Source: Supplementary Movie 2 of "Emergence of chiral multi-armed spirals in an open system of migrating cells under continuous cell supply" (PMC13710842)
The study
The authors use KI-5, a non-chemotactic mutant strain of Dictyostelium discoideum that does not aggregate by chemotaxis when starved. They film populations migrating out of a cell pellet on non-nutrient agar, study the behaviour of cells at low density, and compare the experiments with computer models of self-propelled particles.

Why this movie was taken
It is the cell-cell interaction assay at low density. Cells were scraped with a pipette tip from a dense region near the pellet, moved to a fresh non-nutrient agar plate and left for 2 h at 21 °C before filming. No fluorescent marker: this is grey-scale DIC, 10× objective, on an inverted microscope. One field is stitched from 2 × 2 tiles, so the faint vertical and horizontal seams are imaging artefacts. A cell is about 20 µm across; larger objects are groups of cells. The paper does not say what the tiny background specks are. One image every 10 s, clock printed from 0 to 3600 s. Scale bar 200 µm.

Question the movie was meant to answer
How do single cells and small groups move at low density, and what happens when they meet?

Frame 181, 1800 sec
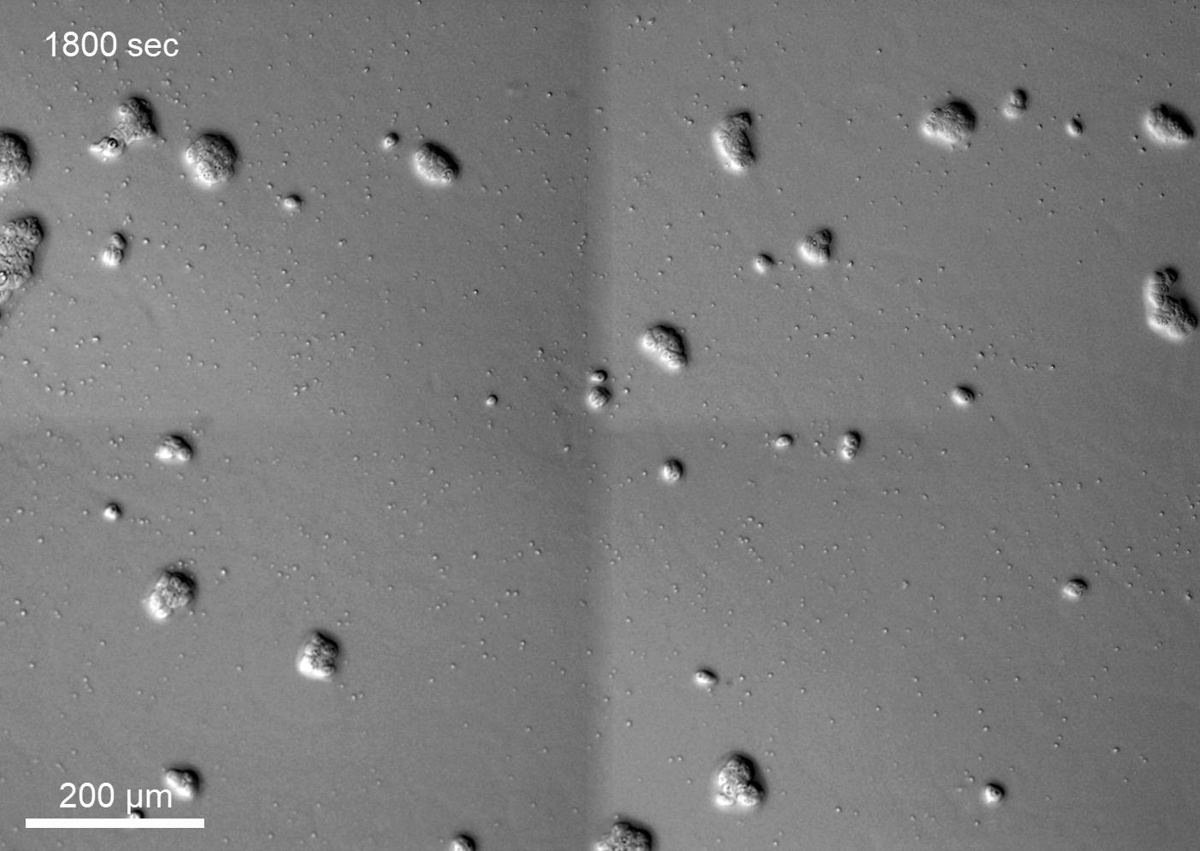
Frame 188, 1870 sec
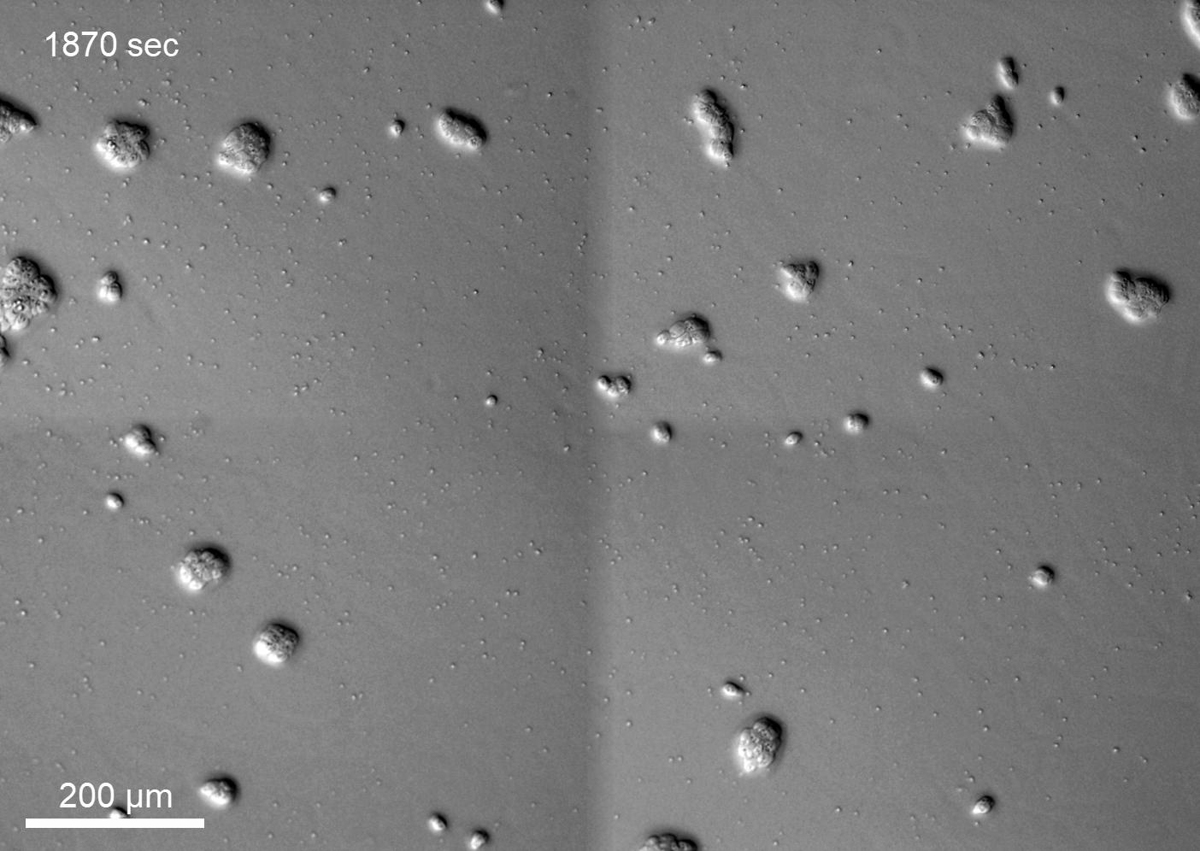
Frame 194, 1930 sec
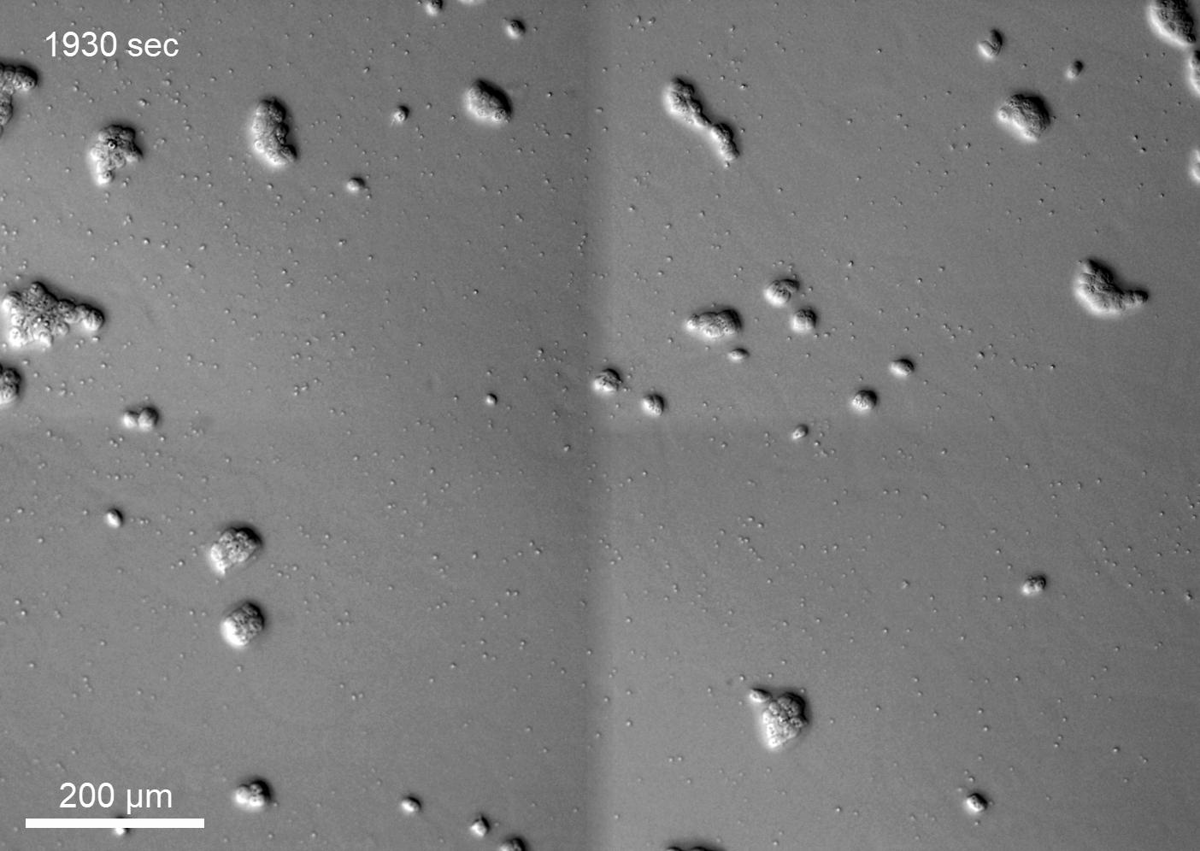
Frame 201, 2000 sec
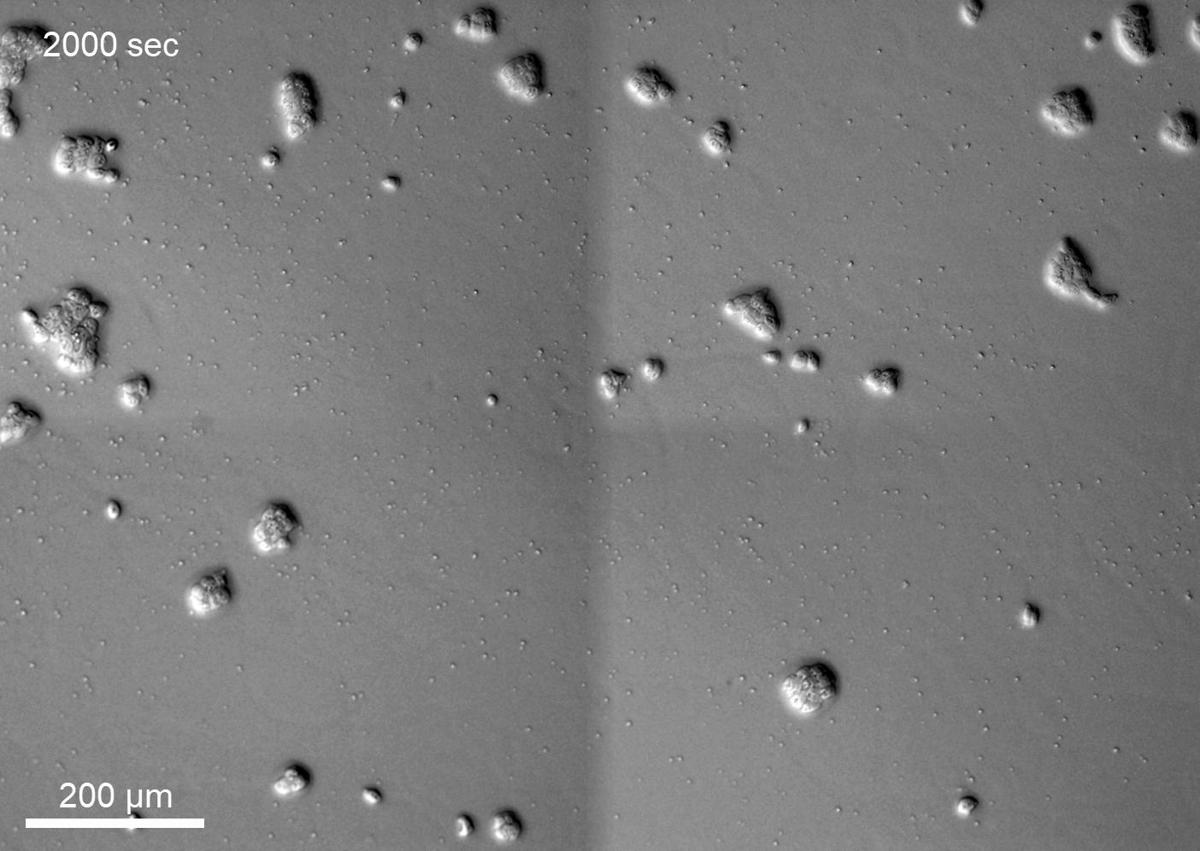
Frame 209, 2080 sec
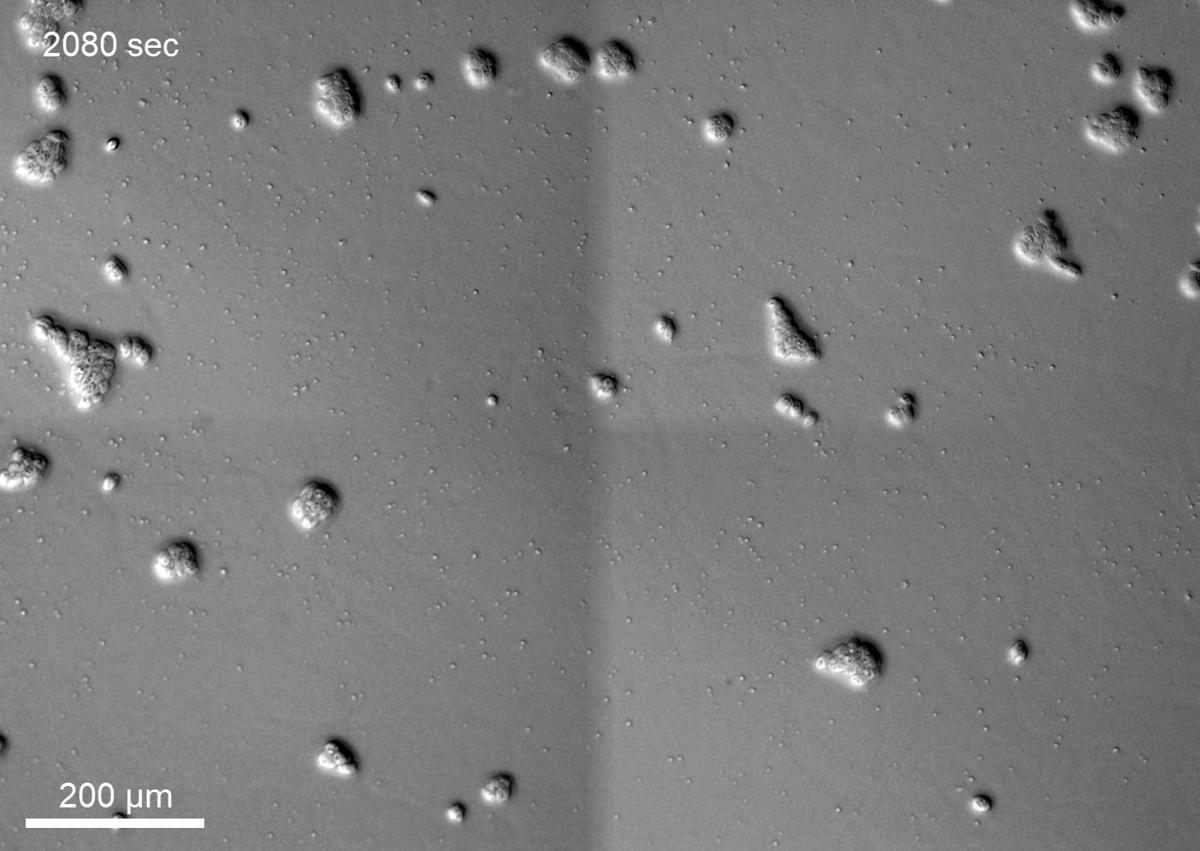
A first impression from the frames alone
A unit shed by a travelling group stays at one site for about half an hour, is passed over, and is not collected. The group leaving the centre shed cells around 1640-1800 s. From about 1800 s nearly every sampled frame to 3600 s shows a cell-sized unit at this site, within roughly 10-15 µm. It is separate from the known round body dropped about 120 µm away. It briefly looks larger or lobed (about 1850-1930 and 2460 s), as if mobile cells join and leave. The top-centre group overran it at about 2880-2900 s and left it in place, and it seems to be the 'lone cell' touched by another group at 3600 s. Lone cells elsewhere cover this distance in about half a minute. Groups may therefore shed cells that have lost motility or are unusually well anchored. If so, some 'left behind' events are sorting by cell state, not adhesion losing to divergent traction.

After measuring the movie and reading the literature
A stuck round cell may hold passing cells
A small round slime-mould cell dropped by a moving group stayed at one spot for half an hour while mobile cells joined it and left, and a large group that briefly absorbed it moved on without it.

What cannot be settled comes first: no dye or label shows whether the stuck body is dead, dying or strongly attached, and the one added test of holding was mixed.

The first reader saw a cell-sized unit left near the centre of the field. It is real, but it is not one cell sitting quietly. A travelling group drags a bright cell along its trailing edge, leaves it at about 1670-1730 s and moves on. Within about ten frames a small motile group runs into it. For ten minutes a cluster of roughly three to four cells stays at the spot; part then leaves, drawing out a thin bridge, and a two-body unit remains. At 2880-2920 s a large group merges with it; as the group leaves, the round body stays and one attached cell is pulled free. This pair remains to the end.

The constant element is a round body, within about 10 µm of one point in 26 of 26 frames chosen because it was visible (by eye). The unit's 120 s displacement is 4-5 µm, against 53 µm for small units, with drift under one pixel.

Immobile bodies occur at four other places in this movie. At (720,137) a cluster sits for about 15 minutes, then leaves a bare immobile body. At (111,145) a ringed body keeps its place while groups flow over it. Movie 3 has two fixed bodies that are covered and uncovered.

Do such bodies hold mobile cells? Cover lasting 300 s or more occurred at 3 of 5 bodies, against 1.7% of random points. But two of the three were found because they were occupied. Among the three found bare, one had long cover and (490,400) had none. Holding is seen at two sites; as a general property it is untested.

Sorting by cell state is weakly supported. This group shed two immobile bodies, and it had absorbed an already slow unit shortly before, which fits 'slow, carried, dropped', but the cell cannot be followed with certainty inside. Another immobile body disappeared as groups passed, so groups also collect. No claim of orbiting survives.

In the passages read, the paper reports fusion, fission and alignment, not anchors; its chirality analysis drops tracks with no movement. The Fig. 3 image could not be opened. Earlier work on this strain says cells left behind revert to random motion, and Dictyostelium can carry and lose passive cargo. A stuck, sticky cell is a modest new case.

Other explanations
1. Balanced pair or cluster pulling in opposing directions, no special cell. For: the unit is multicellular nearly throughout, and was seen alone only about 80 s. Against: the round body keeps its place when partners leave or a group pulls; the (720,137) cluster reduces to an immobile body. About 0.2.
2. Different motile cells passing by chance. Against: site occupied in every frame viewed; random points are rarely covered for 300 s (1.7%, maximum 630 s). True only of the partners. About 0.02.
3. Sticky or defective agar patch. For: body stays at one point. Against: an object covered this point at 158-176 without being held (190 s), and the shed cell arrived inside a group. About 0.08.
4. Stitching, drift or repeated frames. Rejected: drift 0.7 px or less, neighbours move normally.
5. Groups sort out slow cells as a rule. Not supported as a rule: 2 immobile bodies were shed by this one group, but 1 other immobile body, (431,380), disappeared as groups passed, so collection also happens. No rate can be given.

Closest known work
Nearest: PMC3725511 (opened by keyword), same KI-5 strain. Soliton-like structures take in cells in front and leave others at the rear. Same: shedding from a moving group. Differs: there, left-behind cells 'reverted to random motion'; here the shed unit stays fixed and is revisited.
PMC6364505 (opened by keyword): Dictyostelium cells pick up, carry and sometimes lose passive particles. Same: reversible pick-up and drop. Differs: cargo is synthetic and is transported; here a cell-like body mostly stays put.
PMC7213982 (opened by keyword): contact following in KI cells; no such case in the passages returned.
PMC13710842, the source (opened): fusion and fission only.
PMC9197732 (adhesion review; abstract only): background.
Left as new: one resolved example of a shed KI cell that stays fixed while companions join and leave, plus one similar site. Not a new principle.

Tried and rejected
- Dwell test: mixed. 3 of 5 bodies have cover of 300 s or more, but only 1 of 3 chosen without using occupancy; (490,400) shows none. General holding claim narrowed.
- Rotation by angular cross-correlation: failed; DIC shading fixed the apparent axis near -46 degrees.
- Winding of the centroid about its median: -4.7, +1.6, -5.1 turns against shuffled SD 1.7-2.4; about 2 SD at most, inconsistent sign. No claim of orbiting or handedness; 0.4 turns at (720,137) also shows none.
- Template match for the round body: accepted the outline of any unit (192 of 194 frames, including wrong ones); not used.
- Tracing the shed cell to the earlier slow unit at (563,373): plausible, not proven.
- Claim that groups never collect immobile bodies: contradicted by (431,380), gone between frames 84 and 88.
- First segmentation printed nothing; rerun in a check, where most listed occupancy sites are background specks.

